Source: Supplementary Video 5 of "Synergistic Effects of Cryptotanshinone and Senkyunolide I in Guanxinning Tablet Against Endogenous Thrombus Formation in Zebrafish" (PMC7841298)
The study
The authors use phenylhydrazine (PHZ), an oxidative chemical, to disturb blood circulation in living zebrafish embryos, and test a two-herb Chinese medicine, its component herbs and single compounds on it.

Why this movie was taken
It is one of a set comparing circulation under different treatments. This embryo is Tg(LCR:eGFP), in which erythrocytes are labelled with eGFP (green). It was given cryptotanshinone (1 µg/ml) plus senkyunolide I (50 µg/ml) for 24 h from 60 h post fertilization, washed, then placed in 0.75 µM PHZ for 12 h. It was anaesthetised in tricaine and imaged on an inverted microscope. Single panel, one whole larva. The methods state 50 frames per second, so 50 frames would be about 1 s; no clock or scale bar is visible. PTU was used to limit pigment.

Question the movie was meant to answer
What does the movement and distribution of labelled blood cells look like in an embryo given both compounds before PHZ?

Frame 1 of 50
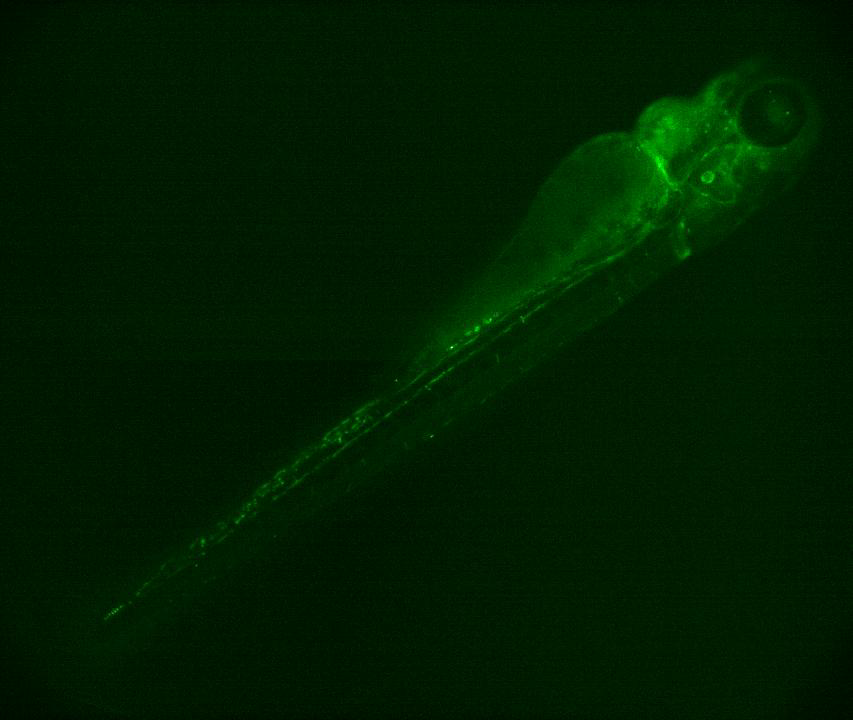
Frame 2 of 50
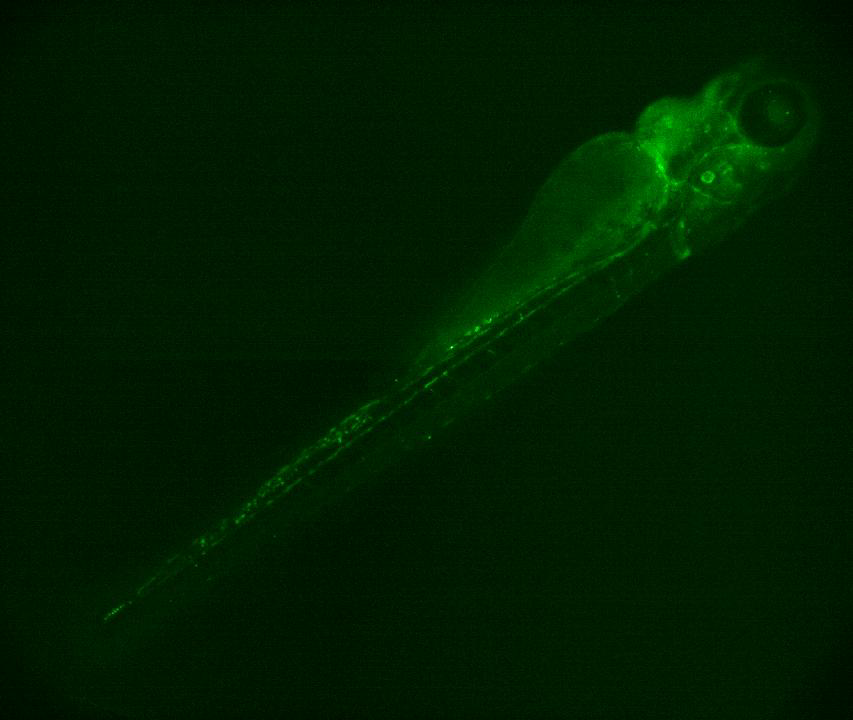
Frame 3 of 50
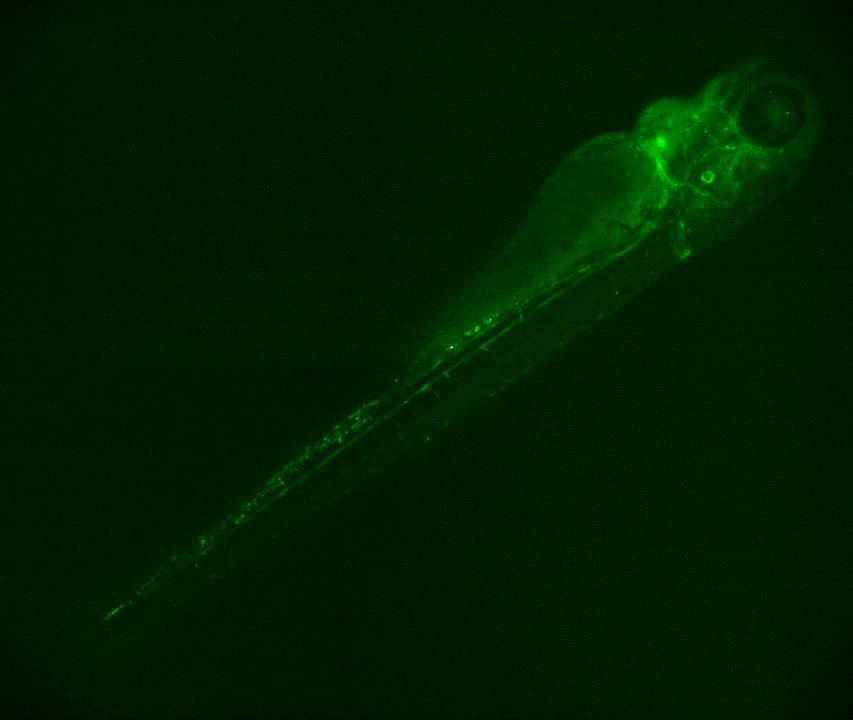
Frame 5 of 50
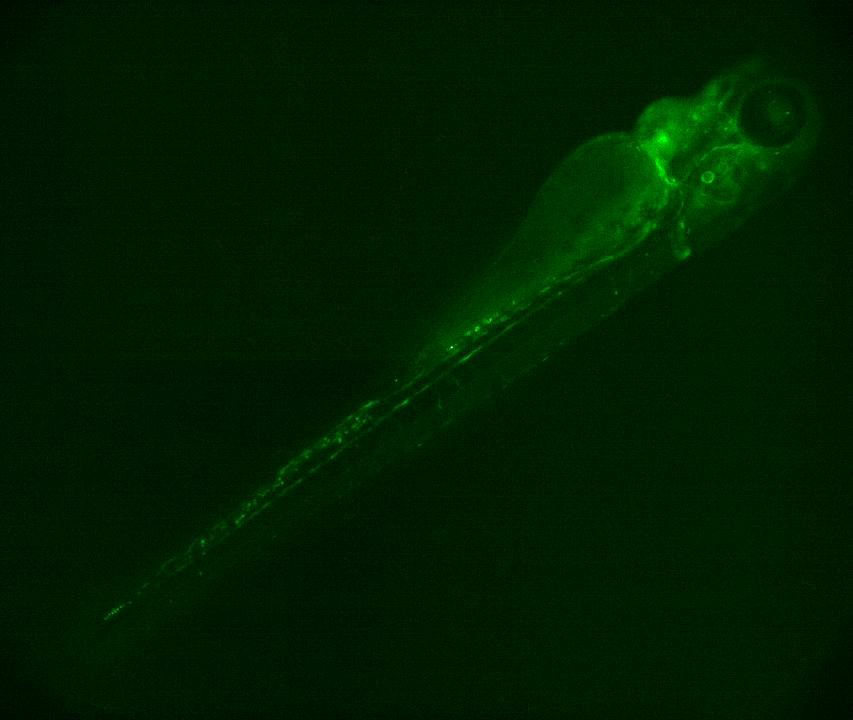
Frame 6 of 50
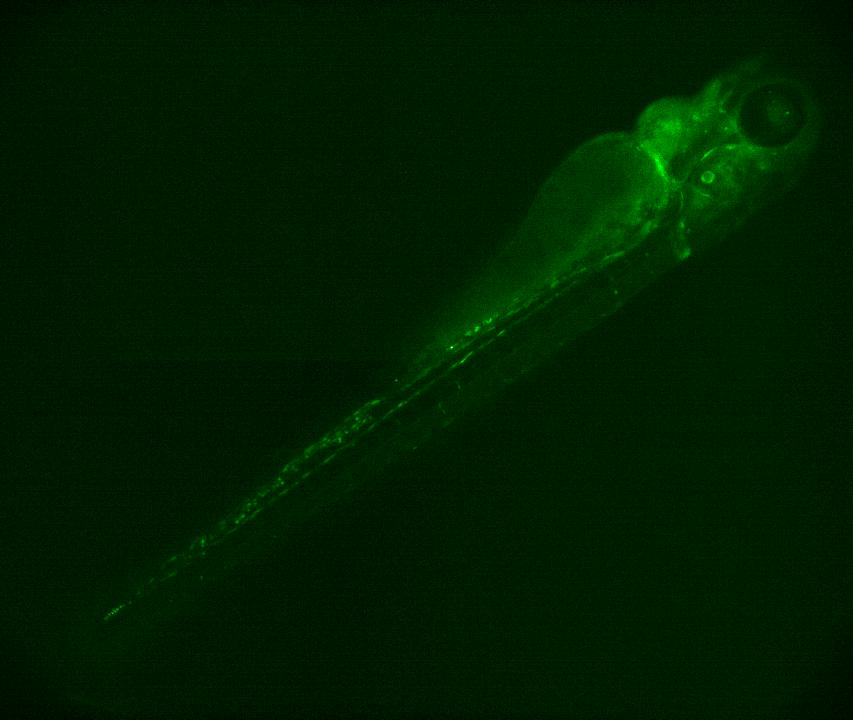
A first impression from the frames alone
A row of very bright spots never moves while blood runs beside it. Frames: a short row of the brightest spots in the trunk, some compact and at least one curved, holds its place from frame 1 to 50, while aortic and venous cells move just dorsal to it. It neither grows nor clears. My notes record similar spots in the PHZ-only movie and none in the untreated one. Inference: these may be red cells lodged in a side vessel bypassed by the main flow. Another possibility is cells that took up labelled debris after haemolysis, such as macrophages or protein-absorbing gut cells. In the second case the spots would report clearance of damaged red cells, not a clot. Gut autofluorescence remains possible.

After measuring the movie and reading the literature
Red cells probably stuck in a gut vessel
In one fish larva whose main blood flow looks brisk after two drug compounds and a blood-damaging chemical, a row of bright spots beside the trunk vein stays still for the one-second movie, most likely red blood cells stuck in a small gut vessel that shows no flow of its own there.

What is untested comes first. No vessel, macrophage or gut marker, no non-transgenic PHZ fish and no recording beyond about one second exists here, so the identity of the spots and their cause are inferred.

The still row is real. All four main blobs behind the yolk hold position to within 0.2 px over 50 frames and keep their brightness, while most points on neighbouring vessels fluctuate several times more. The fish does not drift and the spots carry normal noise. Other still spots exist in the tail; three of the four main blobs in the row are at or above the brightest of those measured.

The first reader offered lodged cells in a bypassed vessel, or cells holding debris. The anatomy favours the first. In the untreated fish a separate flow runs just ventral to the trunk vein in 14 of 14 windows; along the row it is found in 0 of 6. Directly in front of the row it is found in 3 of 3, at the same depth, so the spots continue the line of a moving vessel. In the GXNT fish the still signal is a ladder of bars and loops between the vein and a flowing gut vessel, the shape of the gut plexus. Red cells normally reach these posterior vessels by 82 hpf, just before PHZ was given.

Some results cut the other way. The aspirin fish lacks posterior gut flow too (1 of 14) but has only a weak cluster at the vein edge, so missing flow does not imply a row. The PHZ-only mass touches the vein and may lie inside it. Only two of four PHZ fish, the main one and GXNT, support a side vessel. The main and PHZ-only masses overlap in position, which absorbing gut cells could share, and the gut is a site of green probe signal in wild-type fish (Fig 5A). Phagocytes within a stagnant vessel would look the same.

The source paper partly contains this. Fig 1C marks the PHZ-only trunk mass as erythrocyte aggregation; the structures in protected fish are visible in Figs 1C and 4C but unmarked, and flow was counted only at a point of the vein. PHZ-induced aggregation in the caudal vein is established (PMC7164150). What remains new is small: two protected fish keep still red-cell signal beside brisk main flow, probably in gut vessels, where the paper's count does not look. An endothelial and a macrophage reporter, with minutes-long imaging of many fish, would settle it.

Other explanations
Macrophages or other phagocytes holding eGFP debris, about 13%. For: PHZ lowers the red-cell fraction (Fig 2C,D); a stagnant vessel could hold them. Against: in-line position with a flowing vessel, ladder shape in GXNT, and in adult zebrafish PHZ clearance was placed in kidney macrophages (PMC6171960). A 1 s movie cannot test migration.

Protein-absorbing gut cells, about 8%. For: the row lies near the posterior mid-intestine where they sit (PMC9464190). Against: main (s 340-405) and GXNT (s 285-321) masses do not overlap in position, although main and PHZ only (328-390) do. No shown route for red-cell eGFP to the gut lumen.

Gut autofluorescence or drug fluorescence, about 5%. For: no non-transgenic PHZ fish without probe; Fig 5A shows the gut is a strong green site with the DCFH-DA probe in wild-type fish, though that is probe signal. Against: absent in the untreated fish. RGB values are compressed display colour and no spectrum.

Kidney tubule taking up freed eGFP, about 3%. For: known protein uptake (PMC9235069, title and abstract only). Against: discontinuous blobs.

Slow normal cells, drift or codec freezing, about 1%: excluded by checks.

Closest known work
Nearest: PMC7841298 (source; opened). Same fish set; marks the PHZ-only trunk mass as erythrocyte aggregation. Left as new: still signal in two protected fish (main, GXNT), its position in line with gut vessels, and absent local flow in the main fish.
PMC7164150 (opened in passages): PHZ zebrafish, erythrocyte aggregation in the caudal vein by stain; different vessel.
PMC12298986 (abstract only): PHZ, caudal-vessel aggregation.
PMC8594921 (opened in passages): smarca5 mutant red cells aggregate in the caudal vein plexus; genetic cause, tail site.
PMC13511000 (opened in passages): normal gut-vessel flow timing; no clotting.
PMC6171960 (opened in passages): PHZ in adults, kidney macrophage clearance; rival process.
PMC9464190 (opened in passages): protein-absorbing gut cells; rival site, no PHZ.

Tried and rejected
My first vein tracking followed the aorta in the aspirin movie, so its band flow values in a check are invalid; redone with checked start points in a check. My earlier count of 3 of 3 other PHZ movies is withdrawn: the aspirin cluster is weak and at the vein edge. Automatic blob counting in a check also flagged streaming and yolk edge in the untreated fish, so only compact peaks were used. Colour-based autofluorescence test: uninformative. CD41 movie as autofluorescence control: other label has still cells in the same band. Drift and codec freezing: excluded. Frequency or drug-effect claims: one fish per condition.

